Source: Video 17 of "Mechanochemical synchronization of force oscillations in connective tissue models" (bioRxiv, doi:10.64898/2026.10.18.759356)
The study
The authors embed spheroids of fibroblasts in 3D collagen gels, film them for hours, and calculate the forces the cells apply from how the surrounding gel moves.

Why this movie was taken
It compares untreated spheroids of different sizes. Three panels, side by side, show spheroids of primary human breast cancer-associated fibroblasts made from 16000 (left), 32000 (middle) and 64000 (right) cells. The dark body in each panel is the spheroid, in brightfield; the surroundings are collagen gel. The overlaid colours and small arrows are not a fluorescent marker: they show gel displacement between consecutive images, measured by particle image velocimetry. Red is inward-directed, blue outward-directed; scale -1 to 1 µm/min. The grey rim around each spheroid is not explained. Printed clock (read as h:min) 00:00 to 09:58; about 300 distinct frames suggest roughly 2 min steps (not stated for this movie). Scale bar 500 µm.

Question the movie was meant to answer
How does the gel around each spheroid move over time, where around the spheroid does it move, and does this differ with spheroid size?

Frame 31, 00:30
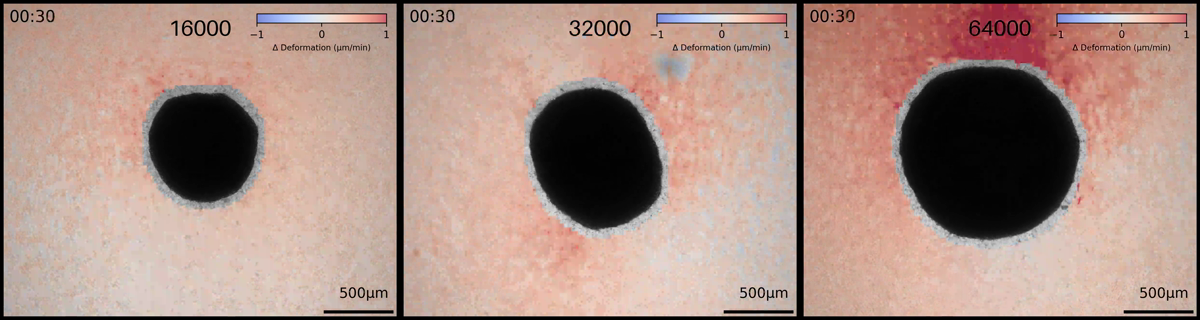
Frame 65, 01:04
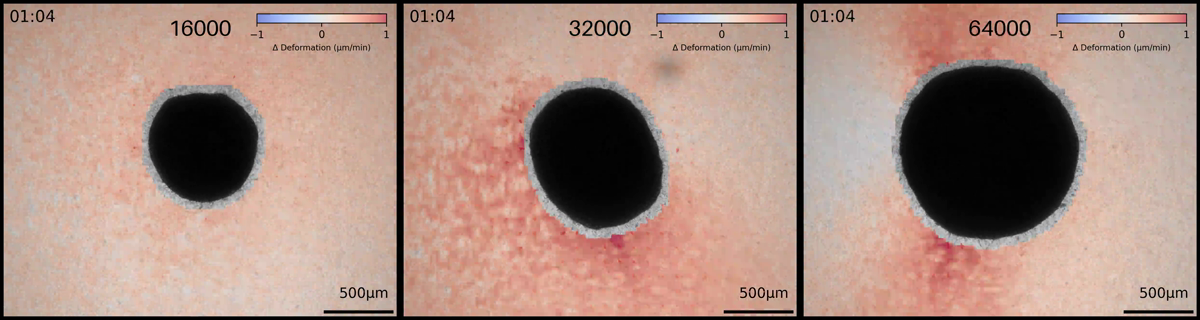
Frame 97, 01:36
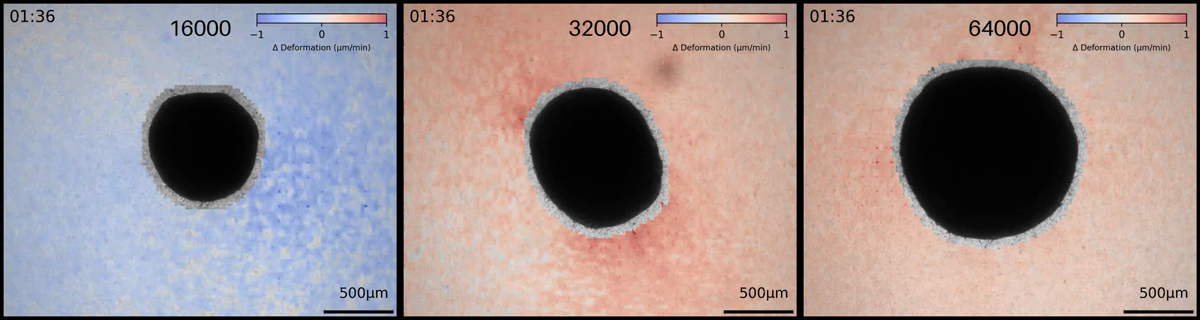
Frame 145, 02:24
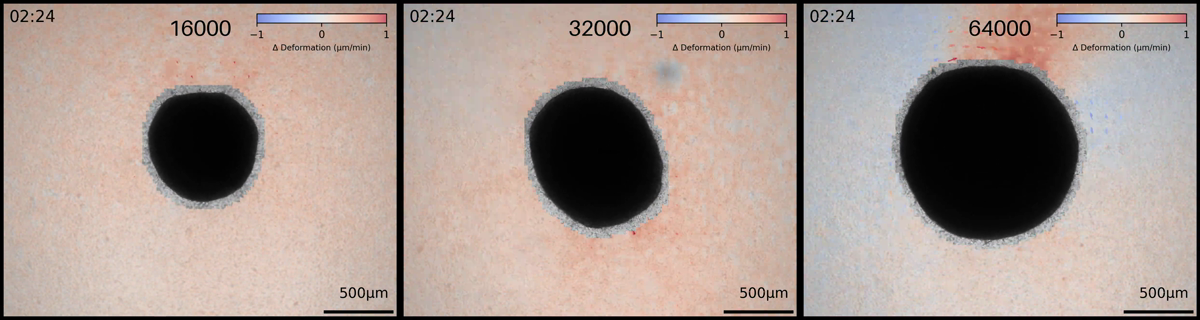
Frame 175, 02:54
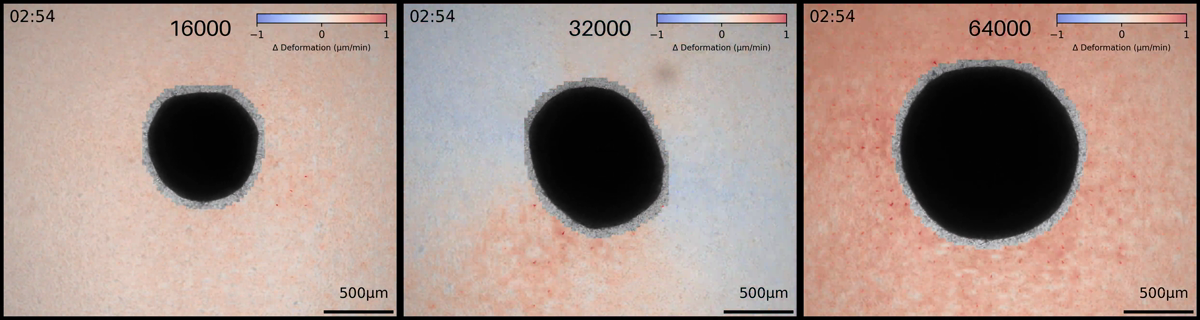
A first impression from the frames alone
A contraction-release wave travels most of the way round the rim at about 0.25 mm/min. Seen: outward motion starts in one sector at 01:40 and the slack sector advances along the rim to about three quarters of the circumference by 01:52, with fast inward flow just ahead of it. A similar front moved round at 00:22-00:30. The background mentions no waves. Established: fibroblasts can contract in response to stretch, and intercellular calcium signals exist. Inference: neighbours relay contraction over millimetres. The speed looks slow for a passive elastic signal, so active relay is more likely.

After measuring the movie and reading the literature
Slack wave circling a fibroblast ball, already reported
Around the largest ball of fibroblasts, a brief loosening of the pull on the gel travels along the rim at about 0.2 mm per minute, but the paper already reports, plots and measures such waves.

When a fibroblast spheroid briefly loses grip on its collagen, the gel springs outward and is then pulled in again. The first reader saw this loosening travel round the largest spheroid between 01:40 and 01:52. In the authors' displacement overlay, it does.

Two limits come first. No dead or cell-free control could be tested. And the check on raw images is partial: sector-by-sector arrival order agrees only weakly for this event (rho 0.25) and in 5 of 8 pulses overall.

In the overlay, slack starts almost together over the right-hand third, then moves clockwise through bottom, left and top. Arrival times between 282 and 112 degrees fall on a line (R2 0.988) at 18.2 degrees per minute: 199 um/min at the rim, 258 um/min in the gel ring measured. Ordered travel covers about 220 degrees, slightly less than claimed. Inward signal is stronger ahead than behind, but within a sector the strongest pull follows the slack. The 00:22-00:30 front is real but spreads both ways.

In the overlay-free movie, the outward sector moves from 273 to 188 degrees in four successive steps. The whole field also shifts, by up to 0.19 pixel per step, but in a direction where the overlay shows mostly inward motion. Rigid drift is therefore unlikely. A cell-driven wobble of the body probably contributes, and the angular pattern alone cannot separate it from a wave: removing the translation-like part abolishes the order.

Well-fitted fronts (R2 at least 0.9) occur in 18 of 37 pulses here, 12 of 30 in the 32000 spheroid and 5 of 23 in the 16000 one; a clear one-way front is rare, 1 of 37 here. One other recording shows continuing bands. SI Video 16, captioned 32000, is the same data as the 64000 panel.

The finding is in the source paper. This movie's caption names the wave; text, Fig. 7 and ED Figs 18 and 22 give kymographs, speeds and directional fits. ED Figs 19 and 21 add force and drug data, not wave speed. Calcium imaging and gap-junction block, which the reader proposed, are there.

What carries the wave is untested in this movie. Active relay between neighbours is plausible, but slowness does not prove it.

One remainder may be unreported: sweeps become more simultaneous with time in 2 of 3 spheroids, not significantly in the largest. It is a lead, not a result.

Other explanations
(1) Sample drift, tilt or rotation, about 0.04. Against: raw median field motion at min 102-110 points (outward) toward about 135, 139, 104 and 62 deg, worked out from a check, roughly 65-140 deg ahead of the troughs at 273-188 deg, where the overlay is mostly inward rather than outward. For: that motion, up to 0.19 px per 2 min (about 0.5 um/min), is not small next to the 0.15 um/min outward signal, and it turns with the event. My first draft called it negligible; that was too strong.
(2) Colour or PIV artefact, about 0.03: separate optical flow shows the same four-step order, with weak full-sector agreement.
(3) Cell-driven rotating wobble of the whole body from unbalanced traction: probably contributes; not separable by angle alone. The paper mentions wobbling.
(4) Ordered local pulses or a phase gradient with nothing passing between cells, about 0.2 as mechanism: fits the near-simultaneous start over a third of the rim; not excluded.
(5) Relay through stretched collagen or the spheroid body rather than calcium or gap junctions: not separable. Slowness rules out a simple elastic signal, not viscous or poroelastic transfer.

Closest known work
Nearest: PMC13738475, the source preprint (read through its DOI). Same movie, phenomenon and interpretation; left as new is only the description of this slow, mostly one-way event and the possible change with time.
PMC12395394 (opened): theory of stretch-activated contraction giving travelling pulses and spiral waves; model epithelia, no fibroblasts or gel.
PMC3653915 (opened): calcium oscillations in single myofibroblasts, 65-84 s, depend on mechanics; no millimetre-scale wave in the passages read.
PMC7192581 (opened): same 5-degree angular force method; no waves in the passages read.
PMC10240816 (opened): dermal contraction, calcium and Piezo1 in skin organoids; no travelling traction wave in the passages read.

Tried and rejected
Rigid drift as the cause: disfavoured by direction, not fully excluded. Removing the translation-like term: abolished the order (R2 0.03), but would do so for a true single-sector wave as well, so not decisive. PIV or colour artefact: disfavoured. SI Video 16 as an independent 32000-cell repeat: rejected, same data as the 64000 panel (r=0.997; measured radius about 622 um against about 492 um plotted for 32000), so the caption looks mislabelled. One-way travel as the usual form: rejected, 5 of 37 pulses and only 1 of 37 with R2>=0.9. A steady speed-up in the 64000 spheroid: not significant. Slowness as proof of active relay: rejected as an argument. Dead or cell-free control: not run.

